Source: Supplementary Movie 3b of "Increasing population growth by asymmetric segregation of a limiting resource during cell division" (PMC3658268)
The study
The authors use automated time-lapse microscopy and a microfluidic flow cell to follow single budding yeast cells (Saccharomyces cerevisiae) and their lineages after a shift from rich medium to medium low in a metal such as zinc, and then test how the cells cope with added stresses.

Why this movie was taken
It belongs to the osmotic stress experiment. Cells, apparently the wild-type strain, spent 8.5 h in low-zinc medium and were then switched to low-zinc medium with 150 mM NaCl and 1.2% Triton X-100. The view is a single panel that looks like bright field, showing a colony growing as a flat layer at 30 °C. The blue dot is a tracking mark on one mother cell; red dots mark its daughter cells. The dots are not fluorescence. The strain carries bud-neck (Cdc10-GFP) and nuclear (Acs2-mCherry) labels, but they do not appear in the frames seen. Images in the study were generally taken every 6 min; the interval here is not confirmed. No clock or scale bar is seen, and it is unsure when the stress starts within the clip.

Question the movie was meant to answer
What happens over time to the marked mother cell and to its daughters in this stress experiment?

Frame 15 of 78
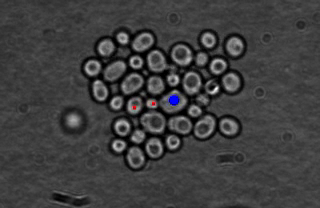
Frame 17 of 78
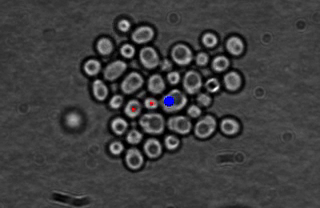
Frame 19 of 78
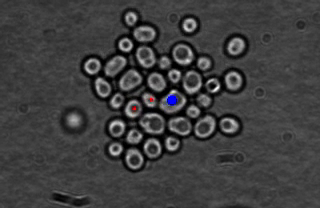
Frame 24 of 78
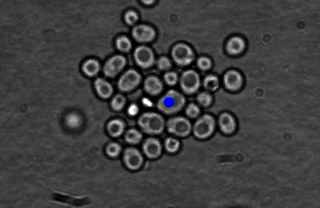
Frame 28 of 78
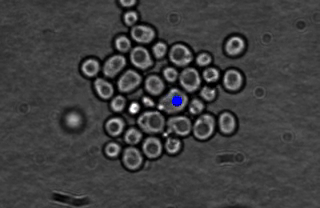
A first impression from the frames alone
Two sister daughters of different ages collapse about two frames apart while their mother stays intact. Frames show two soft, dotted daughters at frame 20 and two small, intensely refractile bodies by frame 23; the closer time course in the notes puts the second daughter's death at frame 21 and the first's at frame 23. Both had been growing, and they were probably more than ten frames apart in age. The background says only that salt and detergent were added, which does not explain near-simultaneous death of two relatives among surviving, similar-sized neighbours. Inference: the sisters share an inherited defect such as low zinc store, wall or membrane weakness, and one external event exposed it. A local event is the rival explanation, since they are also near neighbours. With one pair, coincidence is possible.

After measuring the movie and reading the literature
Two sister yeast cells collapse two frames apart
In salt and detergent, two of one yeast mother's three marked daughters collapsed two frames apart while the mother and the third daughter survived; the deaths are what the source paper uses this movie to show, and one pair is too few to say whether their close timing means anything.

The test that would settle the proposed cause, sister versus unrelated daughter deaths across many marked families, could not be run: the movie marks one family.

The observation itself is sound. Two of three marked daughters collapse; the one marked mother does not. The second daughter is an ordinary small cell at frame 20 and a shrunken, saturated body at 21; the first follows between 22 and 23. Each loses about half its bright area in a single frame, and the authors' marks disappear at the same two frames. Kinship rests on those marks.

The proposed inherited defect is not supported. The mother starts another bud about frames 27-28, and that daughter is alive and larger at the end. A defect confined to earlier daughters cannot be excluded. Four small-cell collapses placed at random would put some two within two frames 34% of the time; a pair named in advance, 6.4%. This pair was named after watching. In Movie 3a, one pair among seven events collapses one frame apart though about 120 pixels separate them, but kinship there is unknown.

Several measurements go against pure coincidence. The two daughters are adjacent, 3a also has neighbours collapsing at frames 17 and 21, and the first daughter brightens briefly as the second collapses. Nearly all tracked cells dim slightly and widen at frames 22-23, near and far alike or more strongly far. That step follows the second daughter's death, is matched in size by other swings, and does not track deaths in 3a (P=0.23, against 0.0025 post hoc here). Debris and background also change slightly at frame 22, so it may be partly focus or registration. I cannot separate these.

Nor do the movies alone prove that daughters as a class are sensitive: larger cells also fail, at about frame 46 here and at frames 8 and 101 in 3a. That claim is the paper's, from pooled counts of 30% of daughters and 8% of mothers (Figure 7B).

The paper's caption already describes daughters dying while the mother divides, although 'die immediately' overstates it. What I read there does not give sister timing. Correlated sister death times are known in cisplatin-treated cancer cells, 93 pairs (PMC6299096). What remains new is the timing of one pair, which is an anecdote. Seen: two collapses, their order, and the survivors. Untested: every cause. I put individual daughter sensitivity plus coincidence at about 70%.

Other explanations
1. Local event, or D2's death harming D1 (about 0.15). For: adjacency, order, D1's brief brightening at 21, the neighbouring 3a pair. Against: other small nearby cells survive by eye; not counted or size-matched.
2. Colony-wide medium change or relaxation (about 0.1). For: 80-100% of tracked cells dim by about 2% at frame 22 and 3% at 23, with outlines widening about 2% each, at least as strongly far from the pair as near it; colony movement is high at frames 15-22. Against: D2 collapses before this step; step z at death frames is 0.0, -2.8, 0.2 and -0.2; the -2.8 is the largest in the clip but 32, 17 and 8 are nearly as large. A post hoc association of deaths with dimming within one frame either side gives P=0.0025 in the main movie (four deaths, two in the same episode, window includes frames after death) but P=0.23 in 3a. The step may be partly imaging: at frame 22 ring debris loses about 6% sharpness, bar contrast slips about 1% and all five background patches change at once. Stress arrival could not be dated.
3. Inherited family defect (about 0.05). For: 2 of 3 daughters died. Against: D3 survives, mother survives.
4. Imaging artefact for the collapses themselves: under 0.01.

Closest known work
Nearest for the event: PMC3658268 (opened), the source; same movie, daughters die and mother survives. What is left is only the two-frame timing of one pair, which is not a finding by itself.
Nearest for the idea: PMC6299096 (opened): sister death times correlate (rho about 0.64, 93 pairs) in cisplatin-treated colon cancer cells, with a distance control on sister fates; different organism and stress.
PMC5643315 (opened): says yeast daughters are more vulnerable to stresses than mothers; no sister timing or salt/detergent in the passages read.
PMC5597794 (opened): fission yeast death rates by lineage; no sister-pair timing in the passages read.
Searches 19-21, 26, 27, 38 showed no yeast osmotic counterpart among titles and abstracts returned.

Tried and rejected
Artefact as source of the collapses: rejected. Salt-shock shrinkage before the deaths: cells brighten about frames 8-19 but outlines do not shrink as a group, so stress onset was not dated. Local swelling into freed space: the frame 22-23 step is not stronger near the pair. Dimming as trigger: D2 precedes it and 3a does not repeat it. Corrected from my first draft: I had said debris does not change with the dimming; ring and bar debris do change slightly and the background shifts at frame 22, so the dimming may be partly imaging. Tracker dates were corrected by eye: a lone 3a cell from 17 to about 27-28 and the main upper-right cell from 30 to 33. Not run: full size- and distance-matched survival of neighbours; lineage tracing in 3a.

